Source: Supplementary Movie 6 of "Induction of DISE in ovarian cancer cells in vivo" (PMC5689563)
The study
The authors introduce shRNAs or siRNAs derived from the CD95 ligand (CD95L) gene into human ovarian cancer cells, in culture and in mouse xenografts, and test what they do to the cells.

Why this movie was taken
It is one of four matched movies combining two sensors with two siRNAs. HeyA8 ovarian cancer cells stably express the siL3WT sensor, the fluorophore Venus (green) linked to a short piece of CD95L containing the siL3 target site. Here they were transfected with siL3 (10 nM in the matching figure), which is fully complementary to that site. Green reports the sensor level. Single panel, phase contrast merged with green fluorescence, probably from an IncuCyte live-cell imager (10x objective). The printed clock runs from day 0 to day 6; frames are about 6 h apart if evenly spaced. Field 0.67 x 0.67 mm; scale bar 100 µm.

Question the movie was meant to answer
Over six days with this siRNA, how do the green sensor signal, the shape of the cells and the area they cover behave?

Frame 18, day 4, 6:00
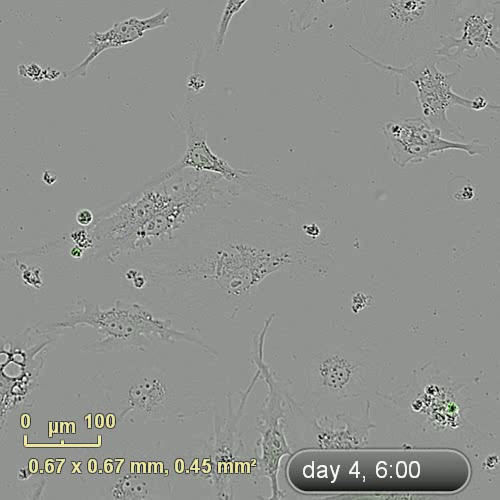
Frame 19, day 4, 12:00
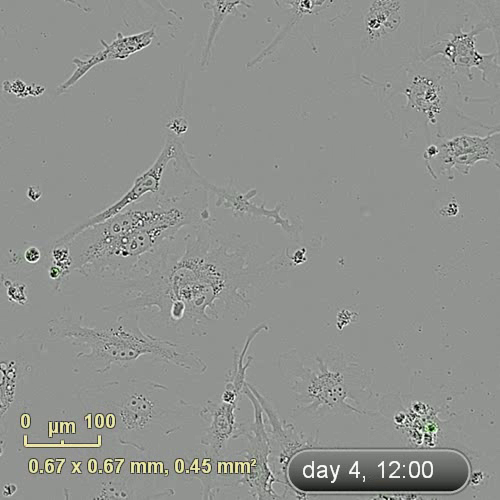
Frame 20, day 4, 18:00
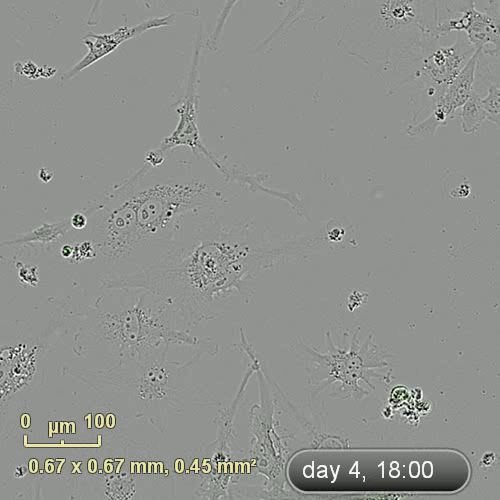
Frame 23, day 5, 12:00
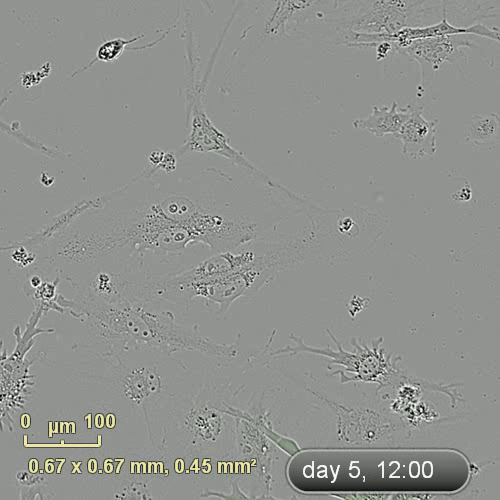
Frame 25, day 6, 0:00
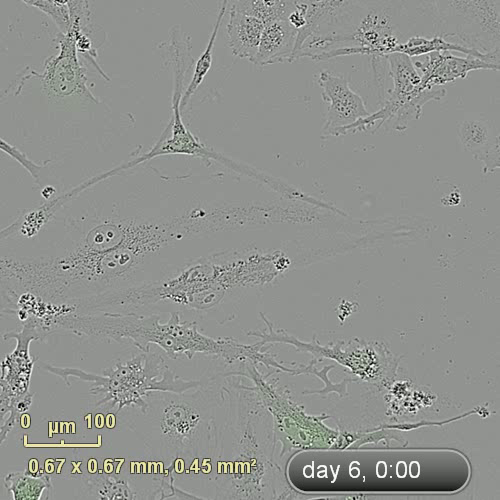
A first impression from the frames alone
A living Venus-positive cell seems to emerge from a corpse pile after apparent dormancy. Frames: a round, Venus-filled body about 25 µm across with ring-like internal structure sits in the pile at day 4, 18:00 and day 5, 0:00. At day 5, 6:00 a spread Venus-filled cell lies under the debris. At day 5, 12:00 the pile is dark, a smooth Venus-positive cell lies at the lower edge, and a broad Venus-positive cell with an intact nucleus is there at day 6. Inference: the cell that gathered the pile on days 2-3 may have rounded and respread, a cell nearly dead may have recovered, or a cell held inside another may have escaped (entosis-like). Each would mean that counting this pile as dead was wrong, and that late survivors can come from apparent remains. Identity across 6 h gaps is not proven.

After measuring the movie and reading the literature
Live cell under corpses rounds; green cell appears
One pile of dead cancer cells was riding on a visibly living cell that probably rounded up on day 4, and a green living cell appeared at the pile twelve hours later, but the movie cannot show that they are the same cell.

The tests that would settle this claim, a nuclear or death label and frames every 10-15 min, do not exist for this movie. The two substitutes that could be run, green content and distance travelled, both came out against one cell persisting throughout.

The images themselves are real, in one pile. Followed backwards, though, the pile was never dormant. From day 1, 18:00 a spread cell with a clear nucleus touches dead neighbours; it gathers some by day 2, 18:00, and its lamellae surround the pile until day 4, 12:00. It was a live cell wearing debris.

By day 4, 18:00 the pile has moved 33 µm and then stops, and a smooth round body of about 27 µm appears. Fine texture on the upper right falls from 0.73-1.03 to 0.11 and 0.30, near that of corpses lying alone; on the right it stays at 0.75-0.89. The carrier probably rounded, but retraction looks incomplete or another cell's process lies there. The pile's total green is unchanged at that step, so a swollen or engulfed green corpse remains possible. Why it rounded is untested. DISE is linked to failed mitosis, but no chromosomes are visible.

At day 5, 6:00 a spread green cell overlaps the pile. Its green is at least 2.6 times the ring's, and the spread carrier had shown almost no diffuse green (28-300 units, against 8,090). Green signal also lay at the lower edge, about 120 µm away beyond the clock strip. I lean slightly to a newcomer. Against that, no approach is seen, the lower-edge signal is back at the next frame, and the one neighbour tracked moved at most 30 µm per 6 h. Sensor recovery in late cells could also turn a carrier green. Linking this cell to the day-6 cell needs 176 µm in 6 h, which makes that link unlikely.

Movie 8, also siL3, warns against the first reading. At 2 of 2 pile sites inspected, rounded or ballooned cells were followed by dark or pale remains, and at one a green neighbour then arrived. Proven return was found at 0 of 3 sites. The siL3MUT movies were too crowded to serve as controls.

The paper shows day-6 stills and population outcomes, not single-cell fates. Clearance by ordinary cells, slippage and recovery of dying cells are each known. What remains is a caution about one pile: it hid a living cell, and frames 6 h apart cannot tell return from replacement.

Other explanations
1. Carrier rounded then respread (failed mitosis, slippage or retraction), about 35%. For: same place in consecutive frames; round cells of similar outline, probably mitoses, occur in Movie 7. Against: green at least 2.6-fold up; 0 of 3 pile sites shows it proven; no chromosomes seen.
2. Carrier rounded and died, and another green cell passed over: part of the 45%. For: a compact dark corpse lies at the pile top in frames 22-23; in Movie 8, 2 of 2 inspected sites went to dark or pale remains (135k to 61k; 125k to 36k, boxes include neighbours), and at 1 of 2 a green neighbour then arrived. Against: that corpse cannot be told from older ones.
3. Swollen or engulfed corpse forms the ring, about 15-20%. For: similar total green before and after. Against: does not explain the lost upper-right lamellae.
4. Entosis-like escape, about 5%: ring structure compatible, no z information, no exit frame.
5. Recovery of a nearly dead cell (anastasis), under 5%: no dying phase was seen in the carrier.
6. Jitter or compression: main shapes survive registration; fine green position does not.

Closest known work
Nearest opened: PMC5655136, DISE as a form of mitotic catastrophe with mitotic-cycle genes down; same siL3/shL3 family, so a rounding attempt is expected; no pile or single-cell return in the passages read.
PMC3006339 (opened): arrested mitotic cells either die or slip and survive; same two fates, but antimitotic arrest and no corpses.
PMC5712531 (opened): epithelial cells and fibroblasts engulf apoptotic cells; same kind as the carrier's behaviour, but uptake is not shown here.
PMC6170572 (opened): recovery of dying HeLa cells after washout, and mention of escape from entosis; no washout or dying phase here.
PMC5689563 (passages read): source, population outcome only.
PMC10907354, PMC10418304 (not opened, abstracts): several fates of entotic inner cells.
Left as new: one unproven case of a corpse-carrying cell rounding under siL3.

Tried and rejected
Integrated green as identity: not conserved (4.6k to at least 12k), counts against one cell but coded in 16-px blocks. Lower-edge green as a walk-in tracer: dips at frame 22 (one x-bin 1430 to 104) but also at 15 and 19, and returns at 23, so it neither supports nor excludes a walk-in. First annulus texture was noisy from debris; replaced by masked and sector measures. Lone-corpse controls partly failed: about half had low peaks or neighbours. Automated centroids at frames 22 and 24 merged with another cell and were not used. Movie 8 box sums include neighbours.

